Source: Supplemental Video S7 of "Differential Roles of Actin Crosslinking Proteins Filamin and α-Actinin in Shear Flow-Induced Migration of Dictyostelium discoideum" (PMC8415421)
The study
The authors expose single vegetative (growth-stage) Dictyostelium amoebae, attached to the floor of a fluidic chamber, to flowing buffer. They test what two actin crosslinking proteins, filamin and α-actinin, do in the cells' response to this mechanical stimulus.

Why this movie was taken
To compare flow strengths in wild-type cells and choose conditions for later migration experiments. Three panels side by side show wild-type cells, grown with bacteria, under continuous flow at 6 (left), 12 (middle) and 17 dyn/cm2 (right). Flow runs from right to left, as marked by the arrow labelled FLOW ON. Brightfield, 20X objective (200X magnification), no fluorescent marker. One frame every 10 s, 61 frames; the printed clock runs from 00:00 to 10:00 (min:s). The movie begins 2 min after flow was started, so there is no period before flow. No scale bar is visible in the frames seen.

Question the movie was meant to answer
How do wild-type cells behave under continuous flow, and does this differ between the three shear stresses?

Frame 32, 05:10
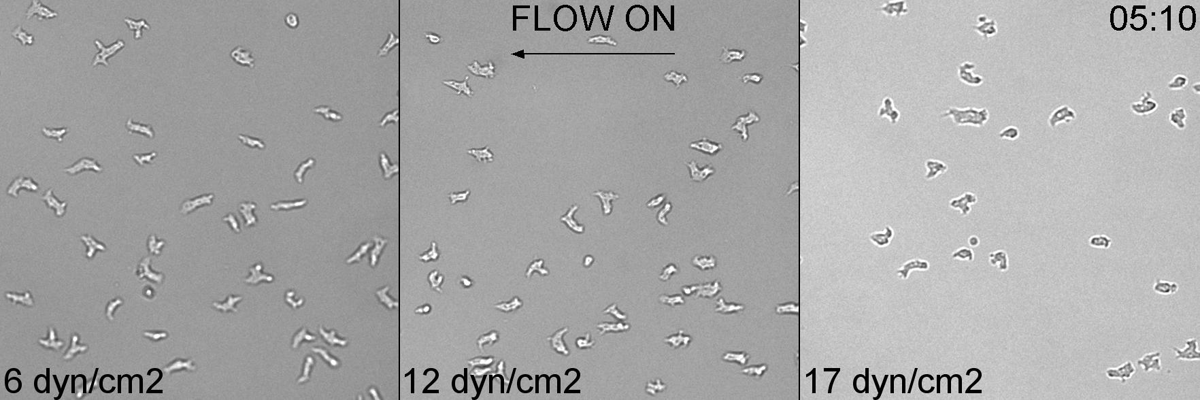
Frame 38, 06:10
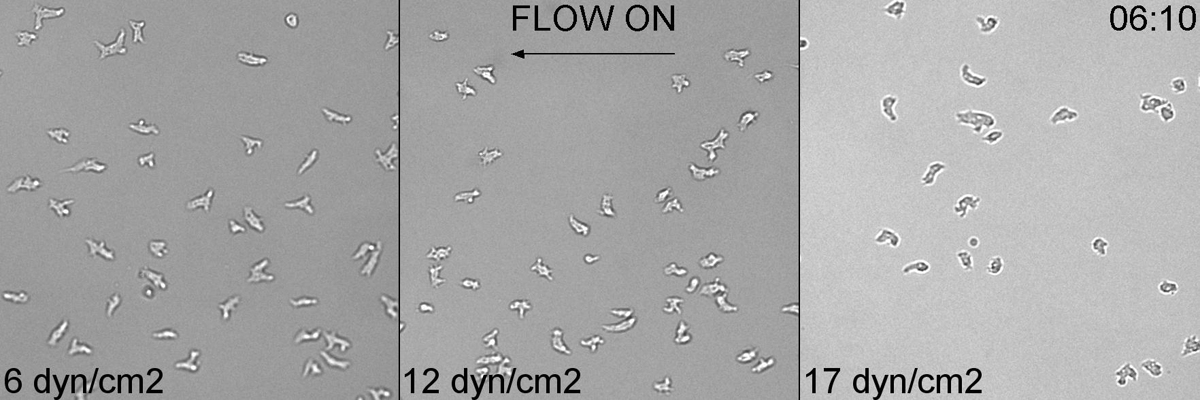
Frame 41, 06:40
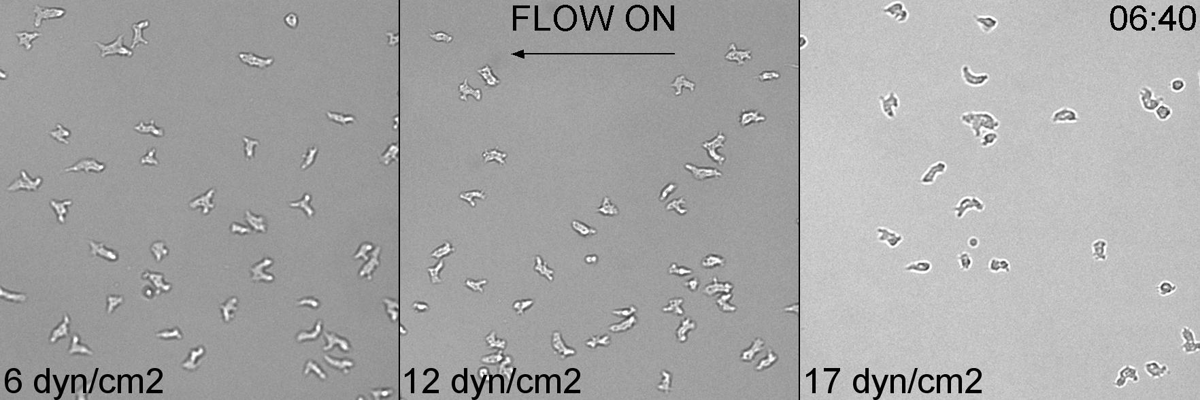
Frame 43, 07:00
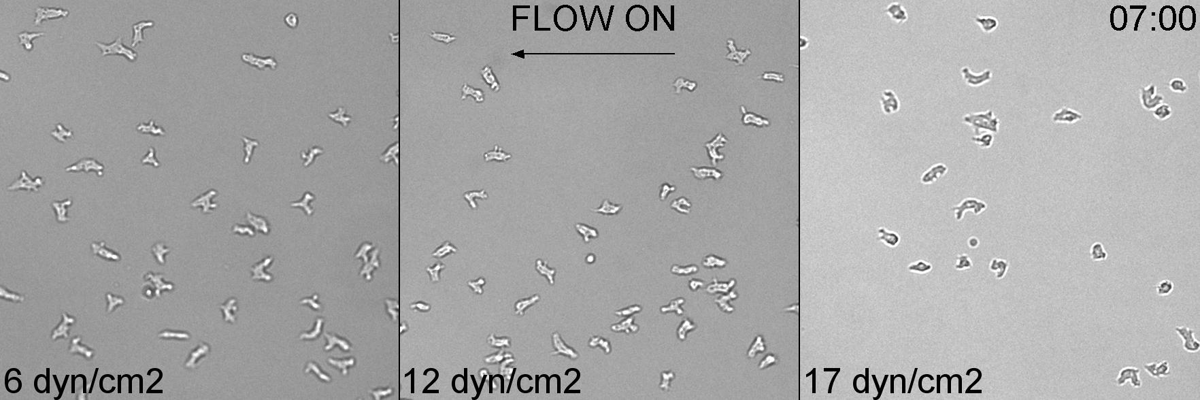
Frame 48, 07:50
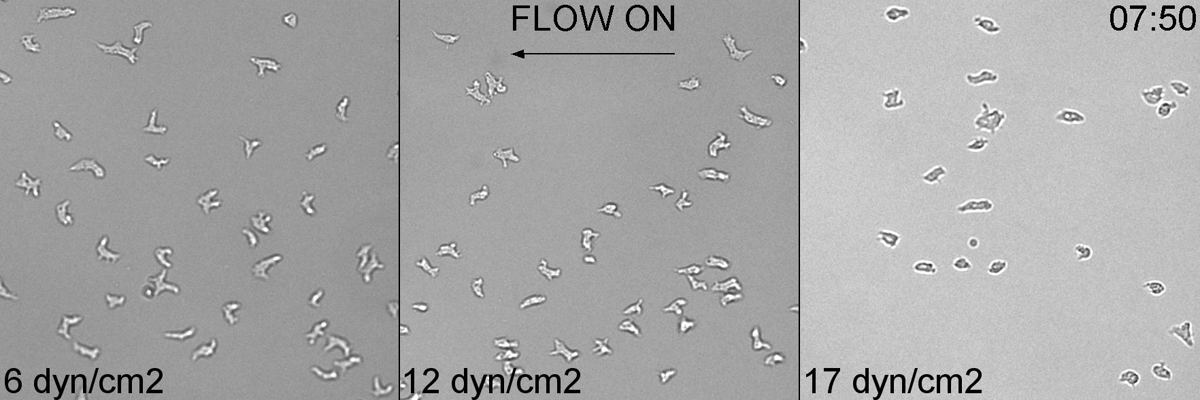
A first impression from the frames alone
A detaching cell, or what tore it off, may have hit a downstream pair that contracts at both ends and then recovers. Seen: the cell under the arrow is present at 05:40 and gone afterwards, and the notes place its loss at 05:40-05:50, when two cells contract abruptly and keep their grip. The contact sheets suggest these are the pair lying downstream of the lost cell, offset by roughly one cell length across the flow. By 06:00 the pair is smaller, and by about 07:40 it is spread again. Inference: a tumbling cell, bubble or debris may have struck them, making an accidental single-cell impact experiment: fast contraction at both ends, then respreading over one to two minutes, against steady background shear. The loss of a nearby speck fits one passing object. The geometry is my addition to the notes and needs checking.

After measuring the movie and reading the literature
Passing object may have jolted three amoebae
In one ten-second interval of one movie, one amoeba vanished, a speck that had not moved for nearly six minutes disappeared, and two neighbouring amoebae abruptly shrank by about a fifth to a quarter without letting go; an unseen object carried past by the flow is the likeliest cause, but that is inferred.

What cannot be shown comes first. No object was imaged, no repeat was established, the true flow direction was not measured, and the only proxy for it, migration direction, does not support the path that fits best. The no-flow movie S3 was not analysed. The cause is therefore inferred from one event. 

What is seen: amoebae here crawl against flowing buffer. In the 12 dyn/cm2 panel, between 05:40 and 05:50, a cell below the arrow disappeared, a speck that had sat still for 35 frames disappeared, and two neighbouring cells downstream shrank to 0.75 and 0.81 of their area with bright lumps on the upstream side. Both stayed attached. Drops that large occur in 5 of 3,420 isolated cell-intervals, and 2 of the 5 are this pair in this interval. The other 28 objects in the panel stay at 0.89-1.13, and drift and displacement are ordinary. One local event is well supported. 

Some measurements weaken it. The lower cell's lump is not among the 25 strongest blob onsets; the upper cell was about as bright at other times; two other cells shortened mildly, to 0.91 and 0.87 of their length; and the lost cell already looked bright upstream before it went. 

The first reader's idea that the lost cell hit the pair fits poorly: they lie 31-46 px to the side of its path, and the speck is off the line. A single passing object fits better: a swath tilted 15-40 degrees from the arrow touches all four affected items and none of 29 others, but the tilt was chosen afterwards. Along the arrow, three unaffected upstream cells stand in the way unless the object came down just upstream of the lost cell. I put the passing object at about 60%. 

Two details need correcting. Contraction at both ends is true of one cell of two. Recovery is partial: summed area falls from 1120 to 815 px by 06:00 and is 1076 at 07:50, when the touching cells are harder to separate. Passive peeling and active contraction cannot be told apart at this frame rate without a marker. 

A possible second case at 17 dyn/cm2, frames 1-2, is confounded by a panel-wide change. S8 gave no repeat. 

The paper mentions detachment only as an effect of shear. Rounding before shear detachment in Dictyostelium and bubbles as an insult to cells in flow chambers are known. What is left is one accidental event, useful as an idea for a deliberate bead-impact test and not as evidence about detachment in general.

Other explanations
(a) The detached cell itself tumbled into the pair: about 15%. For: it is upstream and looked bright at its upstream end beforehand; ignoring the speck, a 10-25 degree path of 4-8 px contact width works with no spared cell. Against: straight downstream lies (438,36), only mildly changed (0.93); it must drift 31-46 px sideways; it misses the speck. 
(b) Panel-wide pump pulse: about 5%. Against: 28 other objects at 0.89-1.13, ordinary displacement. A local flow disturbance without contact is not excluded and is not separable from the main explanation. 
(c) Coincidence of ordinary shear peeling: about 7%. For: the paper reports detachment starting by 17 dyn/cm2, and the second segmentation and blob ranking make the pair's change look less extreme. Against: the 2-of-5 count and the speck's loss in the same interval. 
(d) Chemical signal from a lysed cell: about 3%. Against: (438,36), nearest to the straight line downstream, hardly changes. 
(e) Imaging or segmentation artefact: about 2%. Against: plain by eye; both segmentations show the area falling. 
(f) Other unseen local causes: about 8%. 
Passive peeling versus active contraction: cannot tell. No marker and 10 s sampling.

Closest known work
Nearest opened: PMC11592243 (passages): Dictyostelium under shear stop, round up with less contact, then detach; same organism and assay type, gradual and attributed to shear. What is left as new: one instance in which a cell is lost while two neighbours abruptly shrink and stay, in the same 10 s. 
PMC7712398 (passages): bubble driven over epithelial cells in a parallel-plate chamber; warns of detachment. Same proposed kind of insult; deliberate, other cells, live/dead end point, no survivor dynamics. 
PMC7007555 (passages): pressing Dictyostelium gives a rapid (<10 s) shift to blebs; sustained load, not brief contact. 
PMC8415421 (passages): same movie, event not reported. 
Not opened, abstract only: PMC10670461 (fluid and bubble flow detach cancer cells), PMC3919814 (PKD2 in rheotaxis).

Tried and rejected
Pump pulse, focus or stage jump at frame 36; straight tumble of the lost cell onto the pair; chemical release; oblique flow read from migration direction (came out against); S8 losses as repeats; S1/S6 pulses as a matching contraction (none found). Extreme ratios in a check included merges, splits and text overlaps, hence the isolated-cell filter in a check, which also leaves out touching cells and frames 1-2. The 17 dyn/cm2 candidate is kept as weak only. Not run: S3 baseline.

